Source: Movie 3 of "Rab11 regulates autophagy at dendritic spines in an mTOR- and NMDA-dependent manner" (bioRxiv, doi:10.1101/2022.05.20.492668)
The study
The authors use cultured rat hippocampal neurons with mature dendritic spines (about 3 weeks in culture) to study the early steps of autophagy at the postsynapse. They follow Rab11, a small GTPase that regulates endosomal trafficking, and Atg9A, a transmembrane protein involved in the initial stages of autophagosome formation.

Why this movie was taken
It accompanies experiments in which tagged Rab11a and Atg9A were expressed together and viewed in live neurons, usually the day after transfection. This neuron is labelled "not treated". Green is GFP-Rab11a (the caption names no mutant); magenta is Scarlet-I-Atg9A; overlap appears white. It is a single merged panel, filmed on a spinning-disc confocal microscope with a 63x lens. The printed clock runs from 0 to 63 s; the exact frame interval is not stated for this movie. Scale bar 20 µm. The white arrowhead was added by the authors to mark a place of interest.

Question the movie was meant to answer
Where are the Rab11a and Atg9A signals in an untreated neuron, how do they relate to each other, and how do they behave over about one minute?

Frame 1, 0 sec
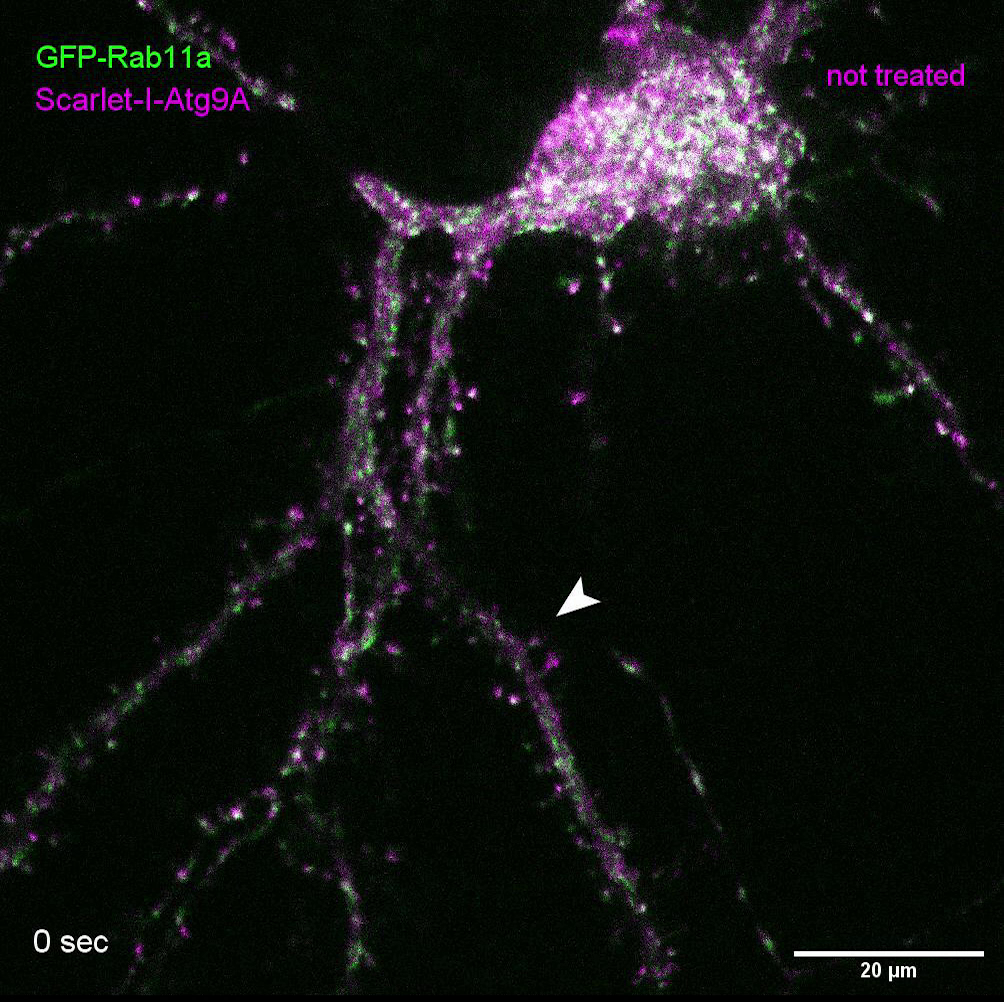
This cultured hippocampal neuron is running its basal membrane traffic, with a soma feeding several branching dendrites. Rab11a marks recycling endosomes, which return internalised receptors and membrane to the surface, including at spines. Atg9A is a lipid scramblase that, in other cells, cycles on small vesicles between the trans-Golgi network and endosomes and helps seed autophagosomes. In HeLa cells Atg9A reaches Rab11 recycling endosomes, where it can meet other autophagosome precursors (PMC3791395), so the movie asks whether the proteins share carriers, stay apart or travel together when autophagy has not been stimulated.

At the start, both proteins are most concentrated in the soma, as expected near the main Golgi and endosome pools, although vesicles packed this closely would appear to overlap even if separate. The neurites are more informative. Most resolvable puncta lying clear of the thick shafts carry both proteins, far more often than chance overlap would give, but in very different proportions: many are Atg9A-rich, others Rab11a-rich, and a few look single-labelled. Atg9A also fills the shafts more diffusely, probably as vesicles too small to resolve. Many puncta beside the shafts, often Atg9A-rich, probably lie in spine heads, but no spine marker confirms this. The neuron therefore begins with two strongly overlapping but unequally mixed pools. Signal overlap does not prove a shared membrane; joint movement would be stronger evidence, and the dendrite at the authors' arrowhead is a place to look for it.

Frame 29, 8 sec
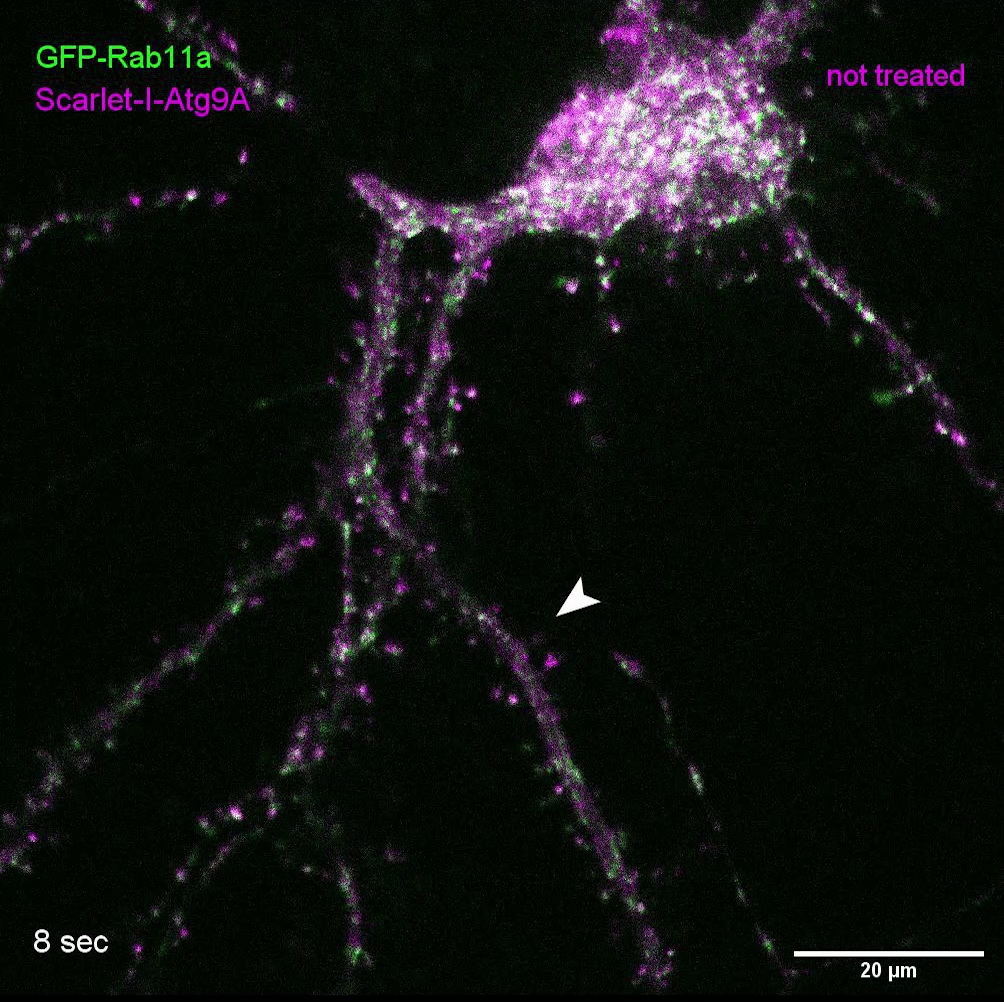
Over these 8 seconds the neuron shows two kinds of membrane pool, one that stays put and one that is rearranged. Most Atg9A-rich puncta beside the shafts, including those flanking the arrowhead dendrite and those just below the soma, keep their positions. This is what vesicles held in spine heads, or at other anchored sites, would do. Inside the shafts, the fine pattern of Rab11a and Atg9A puncta changes: Rab11a-rich spots in the paired proximal dendrites and near the branch point shift, fade or are replaced by others.

Such turnover probably reflects carriers moving along dendritic microtubules, as known for Rab11 endosomes, although small focus changes could make some spots come and go. No single carrier can be followed securely here, so joint transport of Rab11a and Atg9A remains unproven. Neither protein is visibly redistributed overall: soma and dendrites keep their partly overlapping pools, consistent with local exchange at steady state.

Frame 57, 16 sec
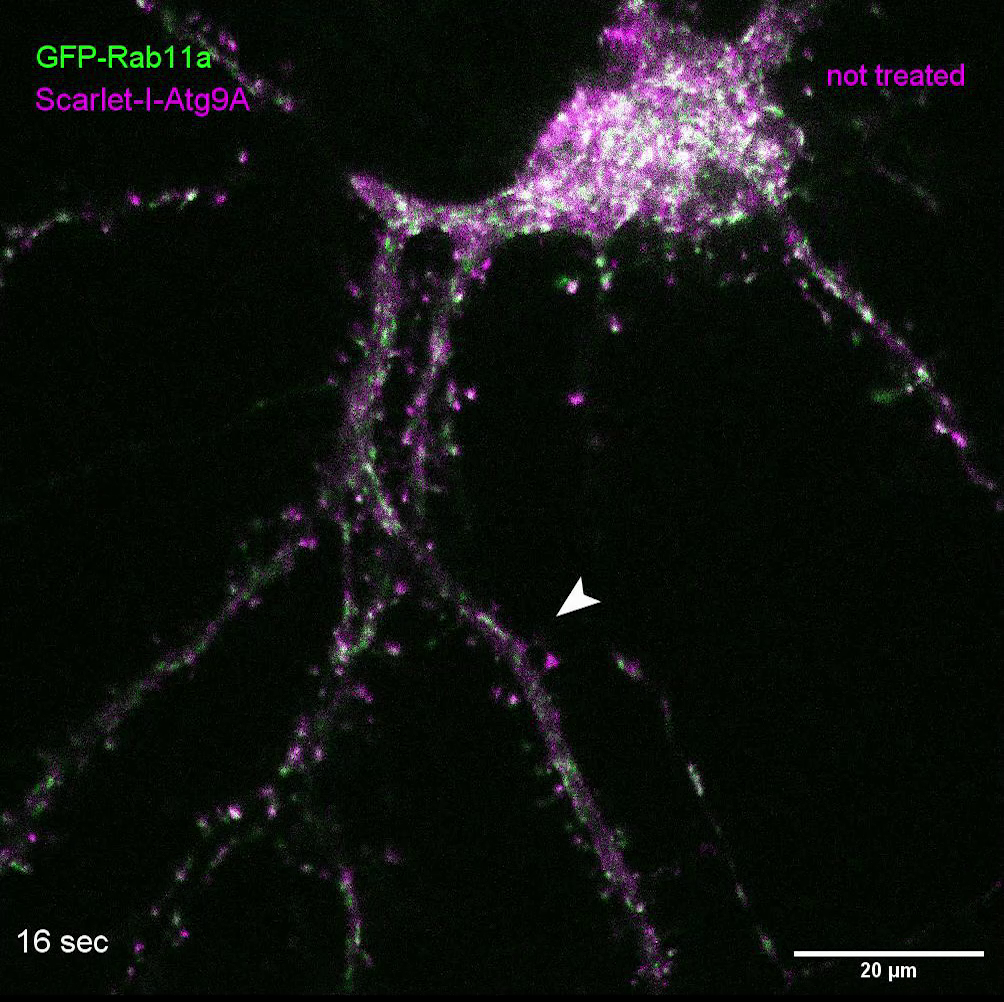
The neuron now moves a small compartment that carries both proteins. In the thin process beyond the arrowhead dendrite, a faint double-labelled body leaves a bright stationary spot soon after 8 seconds and travels back along the process. It covers nearly 2 µm in about 2 seconds, pauses, then drifts about half a micrometre back by 15 seconds. Rab11a and Atg9A follow the same path with the same reversal, so here they probably share a carrier or ride on tethered ones. The larger double-labelled structure in the same process also stretches by about half a micrometre in both signals. It is therefore not rigid, and may hold several compartments close together.

Rab11a membrane in the dendrites looks tubular in places. In the arrowhead dendrite, just before its bend, Rab11a spots join from about 12 seconds into a streak some 3 µm long, overlapping Atg9A in the shaft; another streak crosses the branch point by 16 seconds. Recycling endosomes are known to form tubules and to be pulled along microtubules, so these are probably elongated endosomes or carriers in file.

The anchored pool persists. The Atg9A-rich puncta beside the arrowhead dendrite and below the soma barely move. One below the soma carries some Rab11a itself and has a separate Rab11a patch at its side, so neighbouring compartments can stay close without fully merging.

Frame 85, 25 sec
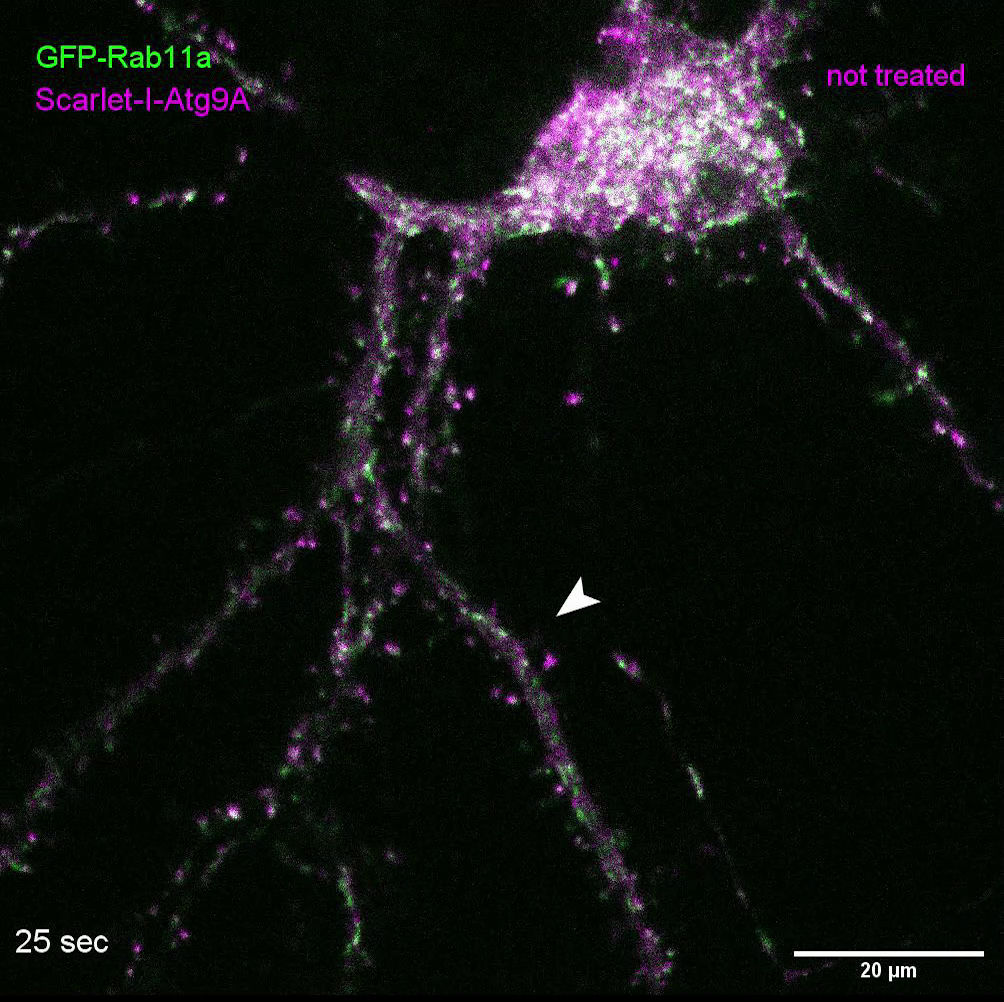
The neuron keeps remodelling Rab11a membrane inside the dendrites while its side compartments hold still. In the arrowhead dendrite, the Rab11a streak before the bend draws back between about 16 and 19 seconds into a compact spot at its soma-side end, a shift of roughly 2 µm, as a retracting tubule or a cluster of carriers would. Atg9A overlaps it, but an Atg9A spot already lay at that end, so joint movement is not established there. The streak at the branch point has also gone by 25 seconds, leaving separate patches; its carriers probably moved apart or a tubule retracted, although tilting out of focus would look the same. In the short process below the soma, two Rab11a spots now look more like one streak, suggesting that endosomes here also change shape or approach one another within seconds.

Beside that process, an Atg9A punctum that was faint from the start has brightened steadily in place, with little Rab11a of its own. Atg9A may be collecting there, or the punctum may be coming into focus; it did not visibly travel in. The small double-labelled body in the thin process beyond the arrowhead dendrite fades after about 18 seconds, so its fate is unknown. The Atg9A puncta beside the arrowhead dendrite and below the soma stay in place.

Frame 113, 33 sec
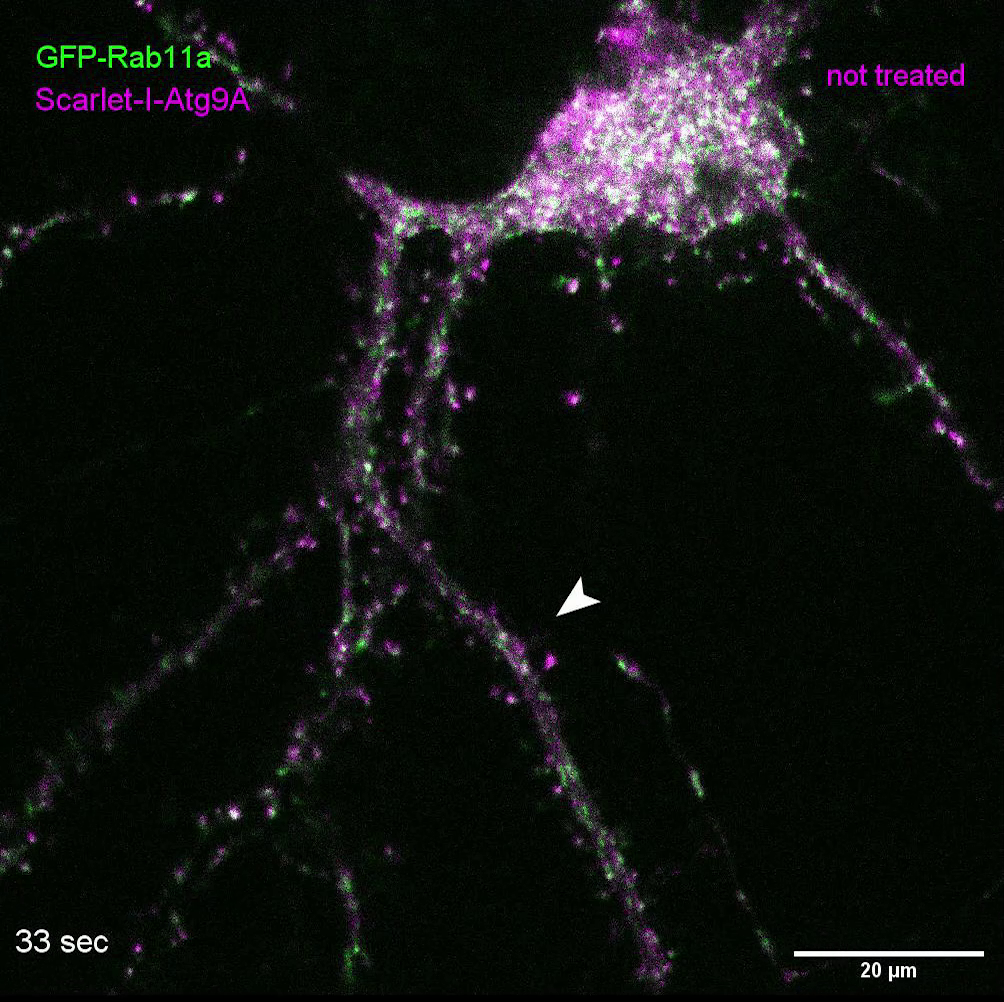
The neuron is now reshaping Rab11a membrane next to Atg9A that does not move with it. In the short process below the soma, the Rab11a streak dims and separates into smaller spots, while the Atg9A punctum beside it stays put. The endosomes there probably elongate and shorten, or cluster and separate, within seconds. This punctum therefore looks like a separate neighbouring compartment, though a small focus change could dim the streak.

In the thin process beyond the arrowhead dendrite the two proteins do move together. The nearer end of the double-labelled structure, which had stretched out, slides back toward the rest by about 27 seconds, a little under a micrometre, in both signals. This is a short local adjustment within one structure and not long-range transport.

The Atg9A punctum at the arrowhead draws together from a three-lobed patch into a compact spot without a clear change in its total signal, so Atg9A membranes there are probably regrouping inside one anchored site, perhaps a spine head; a slight tilt or focus change could contribute. Rab11a also has a stationary pool: a Rab11a-rich patch in a side protrusion of the dendrite on the far side of the soma keeps its place. Closer to the soma in the same dendrite, a bright double-labelled spot is no longer distinct, but whether it moved, split or left focus cannot be told.

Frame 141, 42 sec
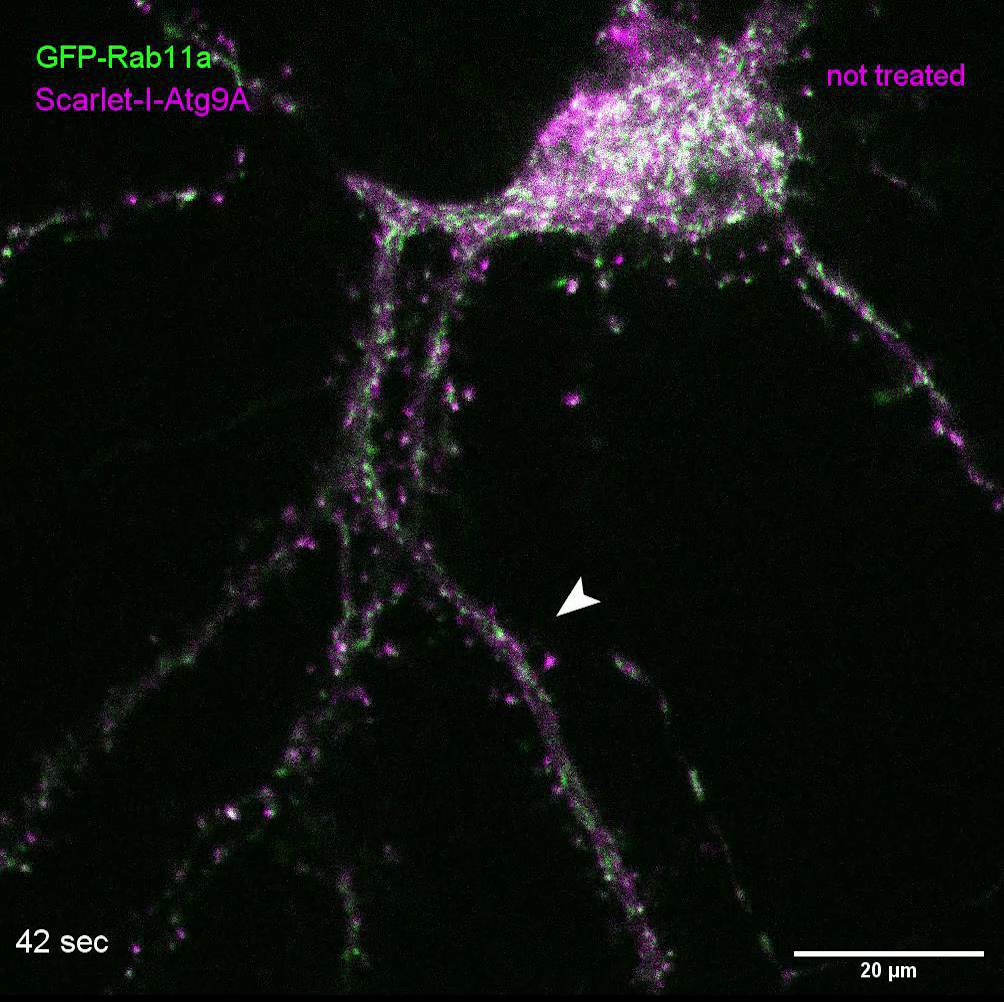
The neuron holds its compartments largely in place over these seconds, a quiet stretch that shows how long the anchored sites last. The isolated Atg9A puncta below the soma and beside the arrowhead dendrite keep position. One below the soma carries Rab11a of its own and still has its Rab11a neighbour, which is now brighter but remains resolved from it. Such stable pairing while Rab11a nearby changes supports long-lived, possibly spine-held compartments where the two kinds of membrane meet without fully merging. The double-labelled structure in the thin process beyond the arrowhead dendrite keeps its length and place.

In the soma, Rab11a remains a crowded mix of granules and short strands, and Atg9A lies among and over them. The texture shifts from moment to moment, but the dark, possibly nuclear area remains outlined by Atg9A, so no lasting tubulation or redistribution is seen.

Farther away, in a thin neurite lying beyond the paired dendrites at the level of the soma, a Rab11a spot becomes visible near 40 seconds and starts to advance slowly, with hardly any Atg9A. It is probably a recycling-endosome carrier pausing between runs.

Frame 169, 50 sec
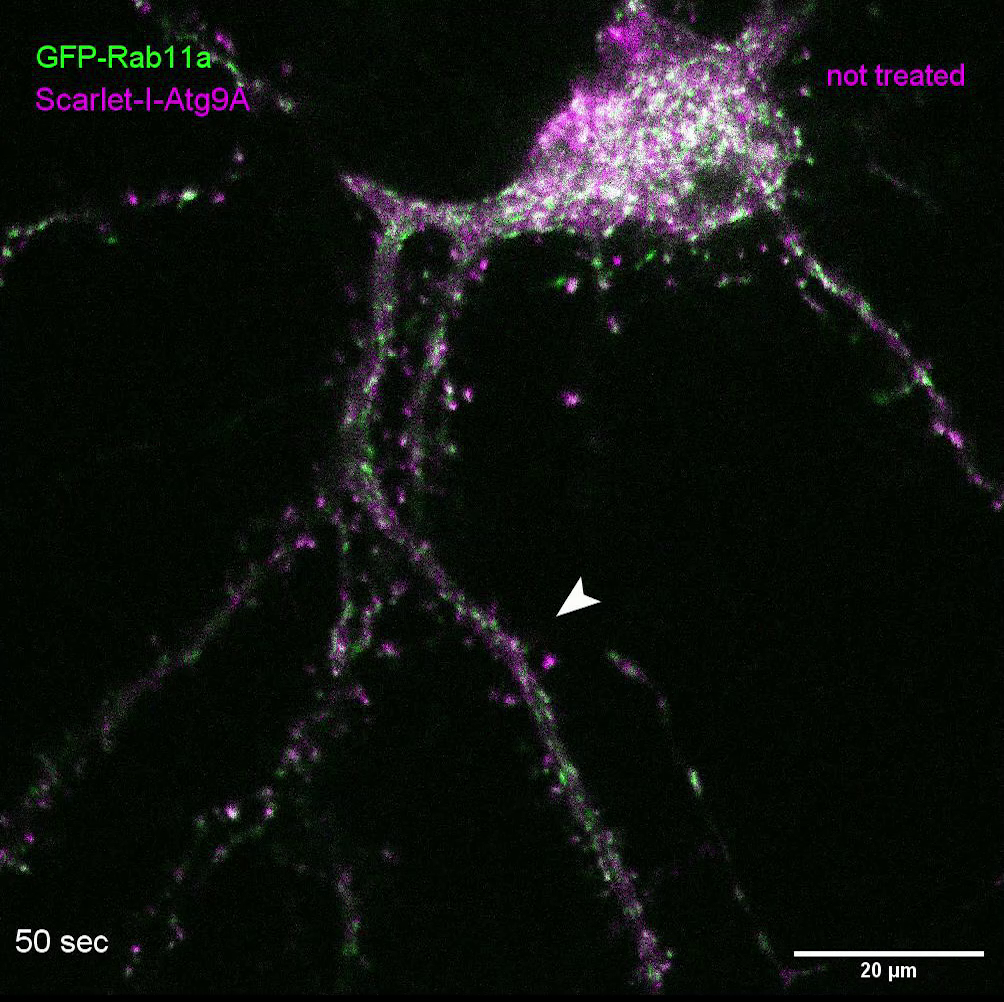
The neuron is now sending Rab11a membrane rapidly along thin neurites. Between 43 and 47 seconds a faint Rab11a carrier runs along a smooth, barely labelled neurite beyond the paired dendrites, covering about 33 µm at close to 8 µm/s and leaving the field with no detectable Atg9A. The neurite is probably an axon. In the other neurite at the level of the soma, the Rab11a carrier that had paused makes a quick run of a few micrometres and stops beside a stationary Atg9A-rich punctum near 44 seconds, then jitters there. The punctum neither moves nor brightens, so this looks like a visit or docking without evidence of exchange. By 50 seconds another bright Rab11a streak has appeared just below the soma.

In the thin process beyond the arrowhead dendrite, the far part of the double-labelled structure begins to slide toward the near part after about 45 seconds, in both signals, so some compartments do move the two proteins together over short distances.

In the arrowhead dendrite, the bright Rab11a spot before the bend is replaced near 48 seconds by spots 2 to 4 µm closer to the branch point, probably the same membrane moving or dividing. Atg9A in the shaft does not clearly follow. The Atg9A punctum beside this dendrite stays.

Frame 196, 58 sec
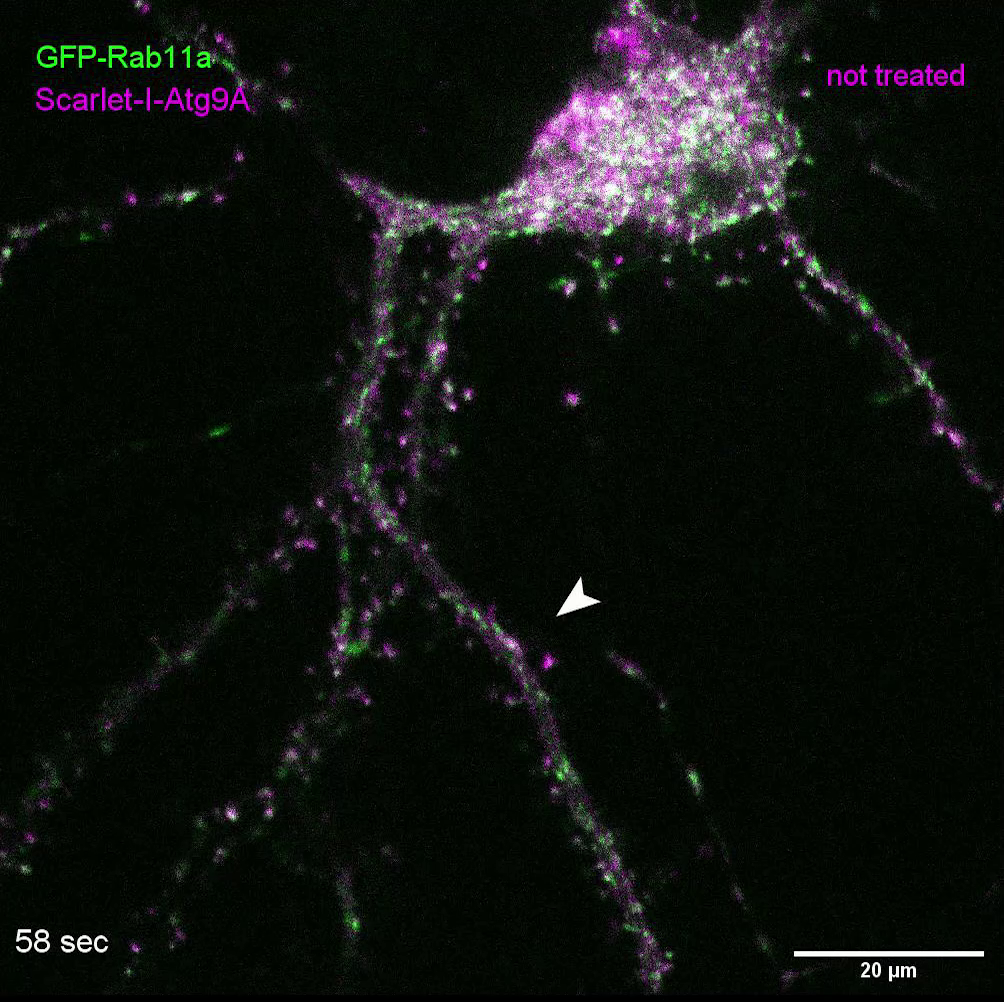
The neuron sends a second, brighter Rab11a carrier along the same thin neurite, the clearest long-range transport so far. The Rab11a streak below the soma at 50 seconds passes the stationary double-labelled punctum by 52 seconds, lies between the paired dendrites near 54 to 55, and is beyond them at 56 to 58, stretched along the faint, smooth neurite, probably an axon. It covers about 50 µm at a nearly constant 6.5 µm/s, so despite brief gaps where it crosses the dendrites it is most simply one carrier. This is fast for microtubule motors: a recycling-endosome cargo in hippocampal axons averaged about 0.5 µm/s (PMC4031619).

No detectable Atg9A accompanies it, and the Atg9A puncta it passes do not move, so at least some Rab11a carriers travel without Atg9A. In the neurite at the level of the soma, the Rab11a carrier that had stopped beside an Atg9A-rich punctum leaves after about 12 seconds and backs away by roughly 2 to 3 µm, while that punctum stays.

The double-labelled structure beyond the arrowhead dendrite behaves differently: its far part has moved 1 to 2 µm to join the near part, carrying both signals, and the whole is shorter. The Atg9A punctum at the arrowhead stays anchored.

